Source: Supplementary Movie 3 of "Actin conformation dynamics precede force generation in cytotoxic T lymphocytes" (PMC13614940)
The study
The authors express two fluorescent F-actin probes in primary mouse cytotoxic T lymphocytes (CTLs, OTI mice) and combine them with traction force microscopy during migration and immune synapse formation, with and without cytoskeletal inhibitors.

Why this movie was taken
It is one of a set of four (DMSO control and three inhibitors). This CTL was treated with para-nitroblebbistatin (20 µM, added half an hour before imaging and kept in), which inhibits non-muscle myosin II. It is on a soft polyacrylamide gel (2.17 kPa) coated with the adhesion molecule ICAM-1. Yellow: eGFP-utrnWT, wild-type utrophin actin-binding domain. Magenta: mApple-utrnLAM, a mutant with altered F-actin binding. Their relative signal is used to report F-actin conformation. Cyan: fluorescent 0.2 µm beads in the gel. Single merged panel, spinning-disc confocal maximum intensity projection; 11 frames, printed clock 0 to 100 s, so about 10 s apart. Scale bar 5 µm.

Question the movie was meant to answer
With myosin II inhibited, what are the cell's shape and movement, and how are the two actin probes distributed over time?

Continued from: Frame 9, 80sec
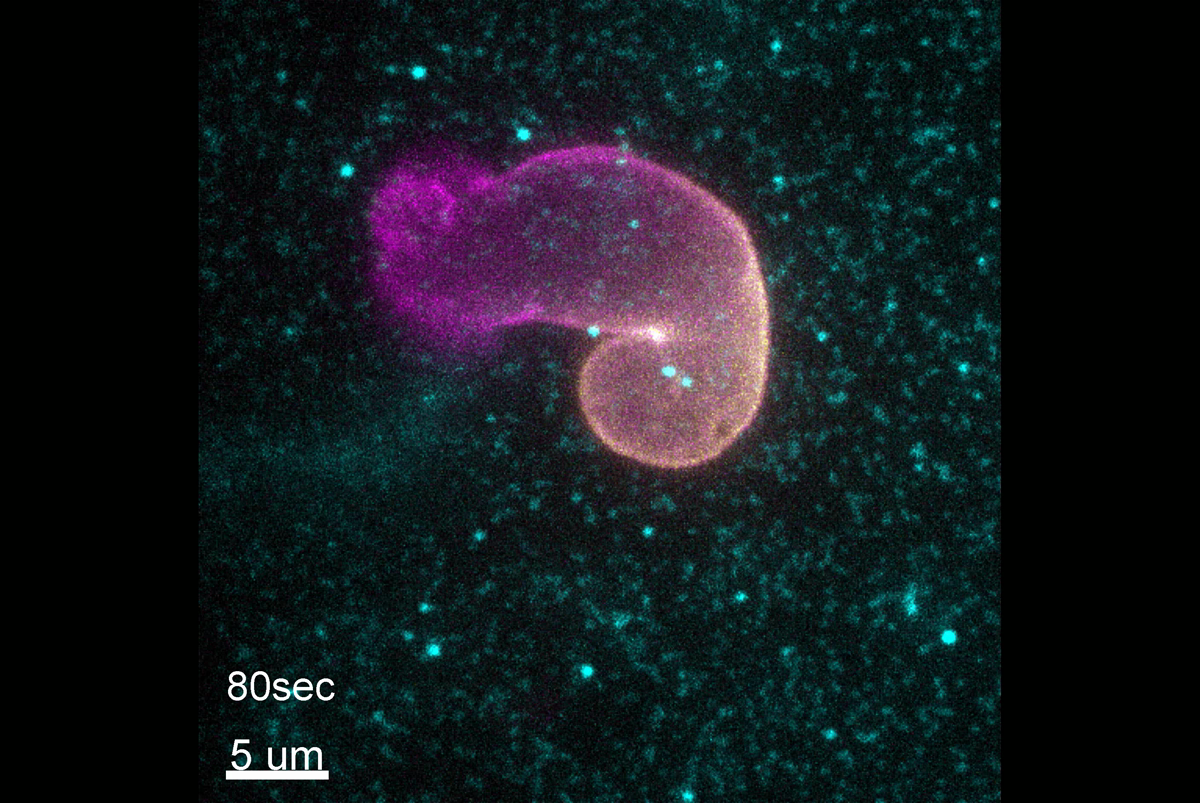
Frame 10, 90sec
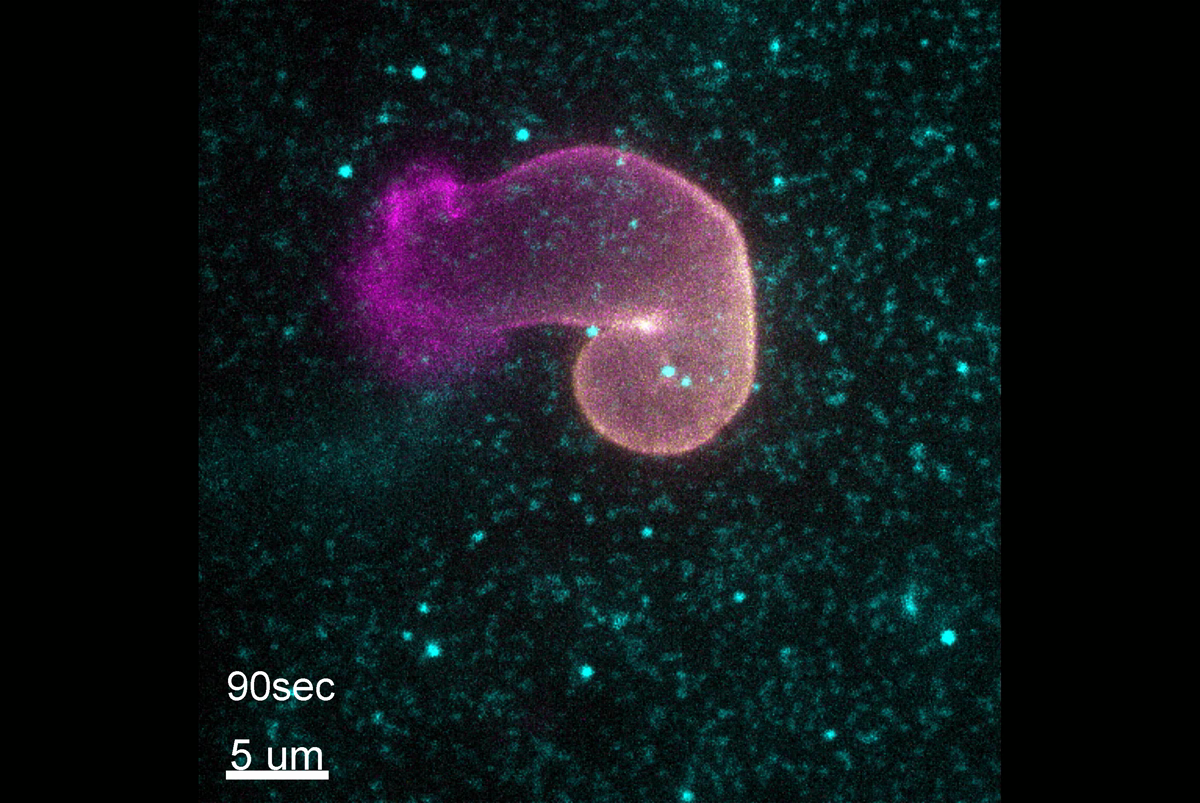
The T cell shifts its leading edge toward the inside of its bend, so the front is now steering along the same curve as the body. The middle of the front advances a little over 1 µm and its inner corner fans out by about 1.5 to 2 µm, with diffuse mApple-utrnLAM and little eGFP-utrnWT. The outer corner falls back by roughly 0.5 to 1 µm. Branched actin assembly is probably now favoured on the inner side.

At the outer corner, the LAM loop becomes a brighter, smaller arch open toward the body. This compaction fits a ruffle folding up as its edge withdraws; closure of a macropinocytic cup is possible, but no separate vesicle is visible. Behind the fan, the inner margin loses its residual LAM band and becomes thin two-probe cortex.

The flank, crease and lobe bottom again advance about 0.6 to 0.7 µm, so rear following remains steady despite myosin II inhibition. Beads show only common drift.

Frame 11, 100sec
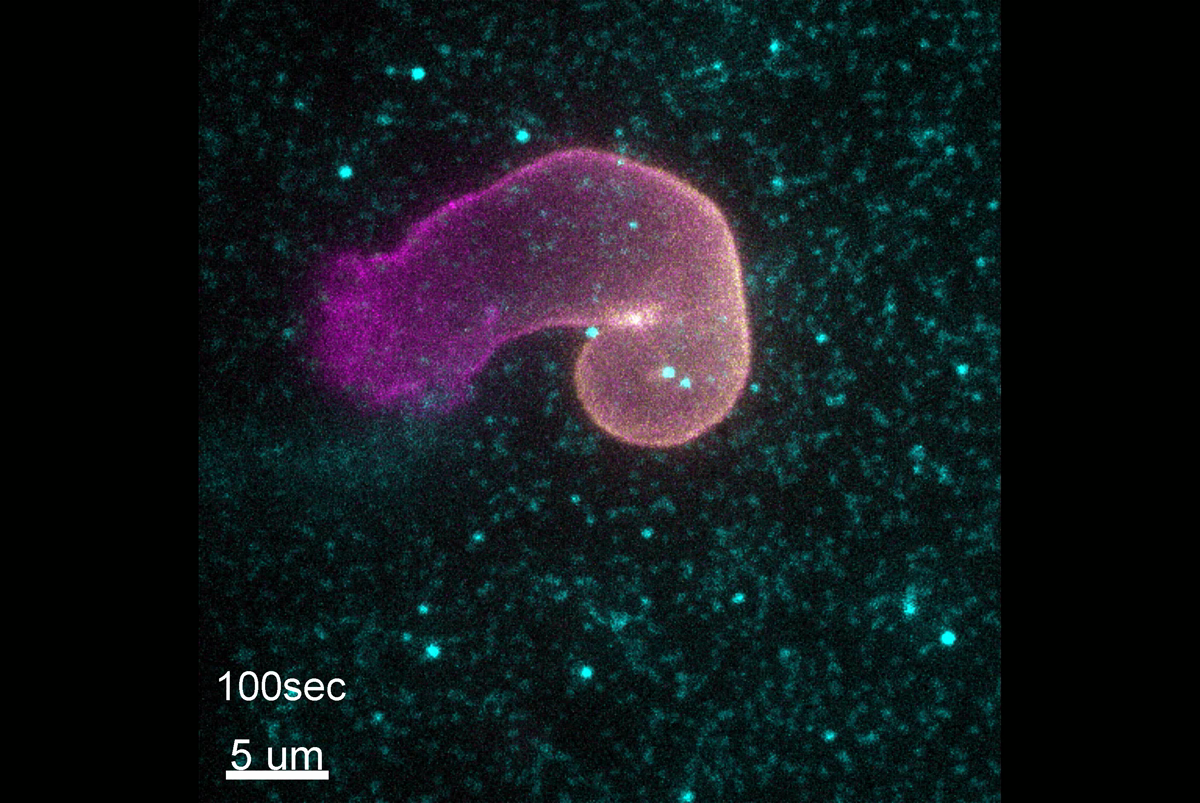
The T cell completes its turn toward the inside of the bend, withdrawing the outer corner of its lamellipodium while extending the new front. That corner falls back by roughly 2.5 µm, more than twice as fast as before, and its mApple-utrnLAM arch disappears, leaving a thin LAM-rich line continuous with the outer margin. No vesicle is visible, which favours a collapsing ruffle over a macropinocytic cup. The front advances by 1.5 to 2 µm and its inner corner by nearly 3 µm, filled with diffuse LAM and little eGFP-utrnWT, so actin assembly probably continues there.

The crease moves about 0.5 µm forward, the flank and lobe bottom only 0.3 to 0.4 µm, and beads show no further local shift. Throughout the movie, this cell keeps its curled shape and LAM-rich front while crawling with myosin II inhibited; wild-type probe, at first strongest around the lobe and its base, is now strongest along the outer flank and crease. The matching DMSO-treated cell is nearly straight, with a spikier front and a folded rear, but one cell of each cannot show that the drug causes the curl or the smooth rear.

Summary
A cytotoxic T lymphocyte crawls by gripping ICAM-1 through LFA-1 while branched actin pushes its front; myosin II normally helps contract the cortex and retract the rear. With myosin II inhibited, this cell still crawls, its centre moving about 9 µm in 100 s. At 0 s it is curled like a comma, about 20 µm long, with a LAM-rich sheet at one end and a rounded two-probe lobe at the other. The lobe draws in during the first 20 s while eGFP-utrnWT spreads along the still stationary outer flank; from 30–40 s that flank retracts and acts as the working rear. The sheet narrows to one main front by 30–40 s, sprouts side protrusions at 50–60 s, and withdraws them by 70–80 s. It then turns toward the inside of the bend by 100 s. From 30 to 100 s the front travels about 13 µm (roughly 11 µm/min), while the inner crease moves about 6 µm (5 µm/min). The front-to-crease distance grows by about 3 µm, the projected area stays nearly constant, and the cell stays curled. Protrusion-driven membrane tension probably pulls the body along, but the movie does not measure tension.

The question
The movie answers this clearly for one cell. The cell stays polarised and curled, with a ragged, changeable front and a smooth rear (0, 50, 100 s), and crawls persistently along a curved path (30–100 s). mApple-utrnLAM dominates the lamellipodium, with little eGFP-utrnWT, in every frame. Both probes mark the rear cortex and the inner crease, and the place where wild-type probe is highest relative to LAM moves from the lobe's base to the outer flank by 30–40 s. LAM in other migrating cells (neutrophils) also favours the leading edge (PMC7688639), so this segregation and rear following persist here despite the drug. Mouse T cells depleted of myosin IIA also stay motile on ICAM-1 with agonist peptide–MHC (PMC3421155). The DMSO-treated cell in the matching movie is nearly straight, has a spikier front and folded rear, and its centre travels about 14 µm in 100 s; its probes are segregated in the same front-to-rear order. One cell per condition cannot show what the drug changed: that needs more cells, ratio images and proof of inhibition. Force is not answered, because no relaxed bead reference is shown; beads stay within a few hundredths of a micrometre of common drift except one under the sheet that shifts about 0.1 µm toward the front by 80 s.

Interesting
1. Wild-type probe on the outer flank more than doubles in the first 20 s while LAM there rises only about 15% and the edge does not move; retraction follows. Withdrawn lamellipodial margins likewise become smooth and gain some wild-type probe within 10–20 s (30, 80–100 s). Cortical actin may take on a rear-like state before it retracts, even without myosin II. Sure of the order here; unsure of cause. Test: faster imaging of the probe ratio along the edge, with a membrane marker and cofilin or formin perturbation.

2. The crease, bright in both probes, travels with the body past stationary beads. It may be a cortical fold that helps maintain the curl, or two cortices overlapping in projection. The DMSO cell also has a bright fold at its rear, so such folds need not come from the drug. Sure that it moves; unsure of its structure. Test: z-stacks with a membrane dye, interference reflection for adhesion, and laser cutting of the crease.

3. The front alternates between one sector and several over about 30–40 s. Sectors may compete for membrane or for actin nucleators. Low confidence, since barely two cycles are seen. Test: longer movies with a WAVE-complex subunit reporter and a membrane tension probe, plus partial Arp2/3 inhibition.

